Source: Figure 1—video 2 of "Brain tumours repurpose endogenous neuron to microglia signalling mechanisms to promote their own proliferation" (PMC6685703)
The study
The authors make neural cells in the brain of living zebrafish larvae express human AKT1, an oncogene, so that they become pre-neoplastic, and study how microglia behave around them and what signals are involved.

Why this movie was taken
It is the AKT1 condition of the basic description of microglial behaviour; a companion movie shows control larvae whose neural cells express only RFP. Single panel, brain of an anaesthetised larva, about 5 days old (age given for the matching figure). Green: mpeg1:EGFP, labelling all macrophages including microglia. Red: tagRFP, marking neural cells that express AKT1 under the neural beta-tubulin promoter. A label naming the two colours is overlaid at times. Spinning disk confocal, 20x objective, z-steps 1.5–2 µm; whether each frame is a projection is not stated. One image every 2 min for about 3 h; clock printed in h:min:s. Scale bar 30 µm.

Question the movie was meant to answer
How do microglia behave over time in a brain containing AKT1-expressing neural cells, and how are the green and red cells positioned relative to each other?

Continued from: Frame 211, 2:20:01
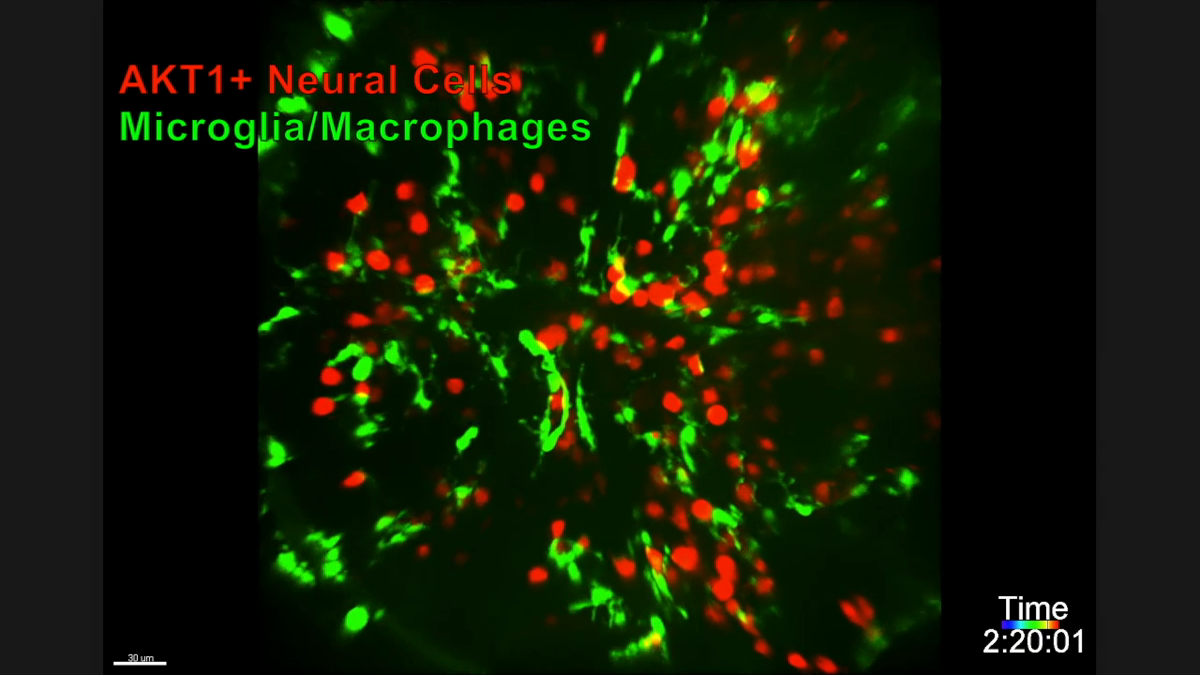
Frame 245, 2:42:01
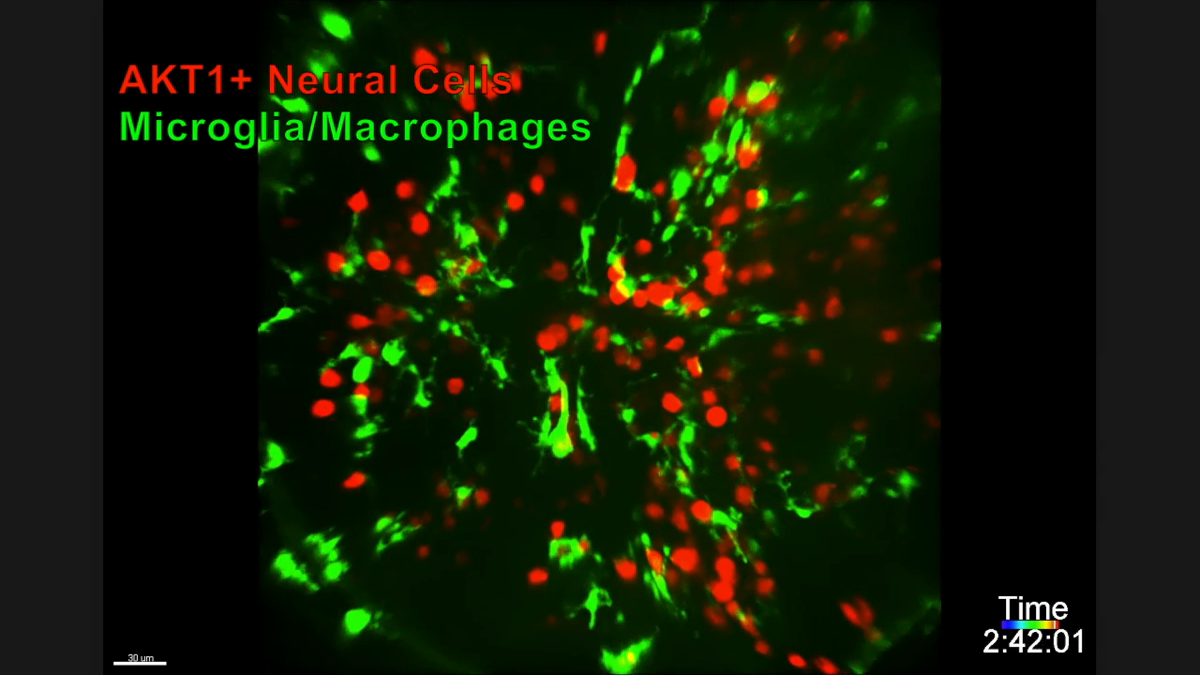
A microglial cell or macrophage carries tagRFP with it as it migrates, the best evidence here for internalised AKT1-cell material. The elongated cell near the edge of the field crawls into its new arm, and the compact tagRFP body within it travels about 24 µm by 2:36-2:42. An AKT1 cell merely stacked in depth would not be expected to share that path. When and how the material was taken up is not shown, because the signals already overlapped at the start.

The faint AKT1 cell described earlier may be a second case. Its microglial neighbour retracts the lower process and by 2:24 surrounds the dim signal as a ring, which persists as it changes shape. The peak tagRFP there is now under half its earlier level. Engulfment with loss of tagRFP is plausible, but depth is unresolved.

The central microglial cell reverses its polarity. The tip that had capped the large AKT1 cell withdraws to a stub and loses roughly two-thirds of its mpeg1 area, while the opposite base enlarges by a similar fraction and rounds up by 2:42. Cytoplasm has probably shifted that way. A side branch appears there at about 2:30, though an adjacent flanking cell could own it. At the base, tagRFP overlap increases as it slides over small AKT1 cells. The large AKT1 cell, now resolved as two overlapping cells, is undamaged.

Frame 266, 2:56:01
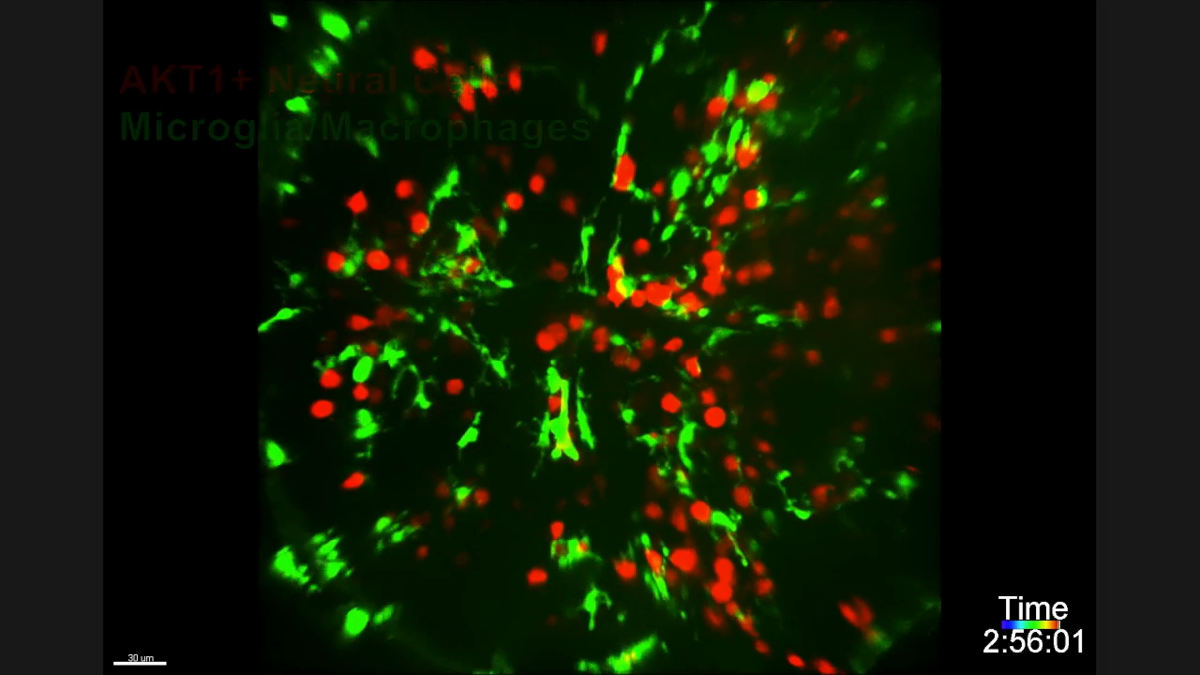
A second AKT1 cell disappears abruptly, in the row of AKT1 cells beside the lateral cluster. It is round and bright at 2:46, with faint mpeg1 signal along its edge, but by 2:48 only a dim speckled remnant is left, fading further by 2:56. Nearby AKT1 cells persist, so a general loss of focus is unlikely. The speed and the remnant are like the loss at 1:56 and suggest rupture that dispersed tagRFP, or rapid removal. A branched microglial cell next to it already overlaps patchy tagRFP, possibly earlier cargo, but transfer into it is not visible. Afterwards that cell spreads brighter, denser branches toward the site, again as if debris or nucleotides attracted it. Thus microglial spreading follows the loss here, rather than visibly causing it.

Contacts elsewhere remain reversible. In the lateral cluster, a microglial cell draws back from an AKT1 cell it had overlapped, leaving it whole. In the central group, the rounded base splits into a knob and a short foot, and its tagRFP overlap persists without clear uptake.

The ring around the faint AKT1 cell remains. The migrating cell near the field's edge has stopped, and the tagRFP it carries dims by roughly a quarter, which could reflect digestion or a change in depth. Most AKT1 cells still survive their contacts.

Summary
Microglia patrol the larval brain by extending and withdrawing processes built on actin and microtubules; AKT1 drives growth and survival in the neural cells they meet. Most AKT1 cells stay whole and nearly stationary for three hours while microglia remodel around them within minutes. A spherical mpeg1-positive cell becomes branched by 0:28 and leaves its cluster at 1:42. In the central group, a microglial tip caps a large AKT1 cell by 1:08, shrinks back slowly, slides off by 2:20 and withdraws by 2:42 as its opposite end enlarges; the AKT1 cell is unharmed. Another microglial cell wraps part of a lateral AKT1 cell for well over an hour, then releases it by about 2:18. A few AKT1 cells fare differently. Two vanish within single two-minute intervals (1:54–1:56, 2:46–2:48), and microglia then spread into or toward each site. A third dims from 1:24 and ends inside a microglial ring. One mpeg1-positive cell carries tagRFP for about 24 µm after 2:18. Compact peripheral macrophages, some perhaps outside the brain, regroup throughout.

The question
The movie answers partly. Microglia are dynamic, and many lie against, flank or curve around AKT1 cells throughout. Contacts can last an hour or more and end without harm, so long contact does not mean engulfment. Clearance is rare but probable: tagRFP that migrates with an mpeg1-positive cell is hard to explain by stacking in depth. The two abrupt losses, among about 140 tagRFP bodies, could be rupture or uptake, and show no visible transfer. In an earlier study of several larvae, contacts lasted hours with AKT1 cells but were brief and occasional with control cells, and phagocytosis was not observed [PMC5821457]. This panel alone cannot show that AKT1 attracts microglia or prolongs contact. A simple count of AKT1 cells within about 6 µm of mpeg1 signal (42–56%) is little above chance and similar in the companion control movie (35–54%). Such flattened proximity does not measure contact duration.

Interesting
1. The capping microglial cell lets go as its opposite end enlarges. Recognition without commitment to phagocytosis, or a competing cue, could explain this. In zebrafish, movement of the centrosome into a branch predicts engulfment [PMC9674339]. I am confident of the retraction, less so of its cause. Test: image centrosome, F-actin and phosphatidylserine reporters in single optical sections.

2. Two AKT1 cells disappear abruptly, and microglia spread there afterwards. The order favours death followed by debris sensing, with moderate confidence; a third cell fades inside a ring, which looks more like uptake. Test: combine caspase and calcium reporters with a pH-sensitive cargo label, and repeat in microglia-depleted larvae.

3. Some microglia elongate in line, including the central group and a chain extending from one AKT1 cell (1:22–2:56). Long, parallel mpeg1-positive cells also form in the control movie, so AKT1 is not required; vessels, radial glia or axon tracts may guide them. The alignment is clear, but its substrate is a guess. Test: label each structure and compare alignment between conditions.

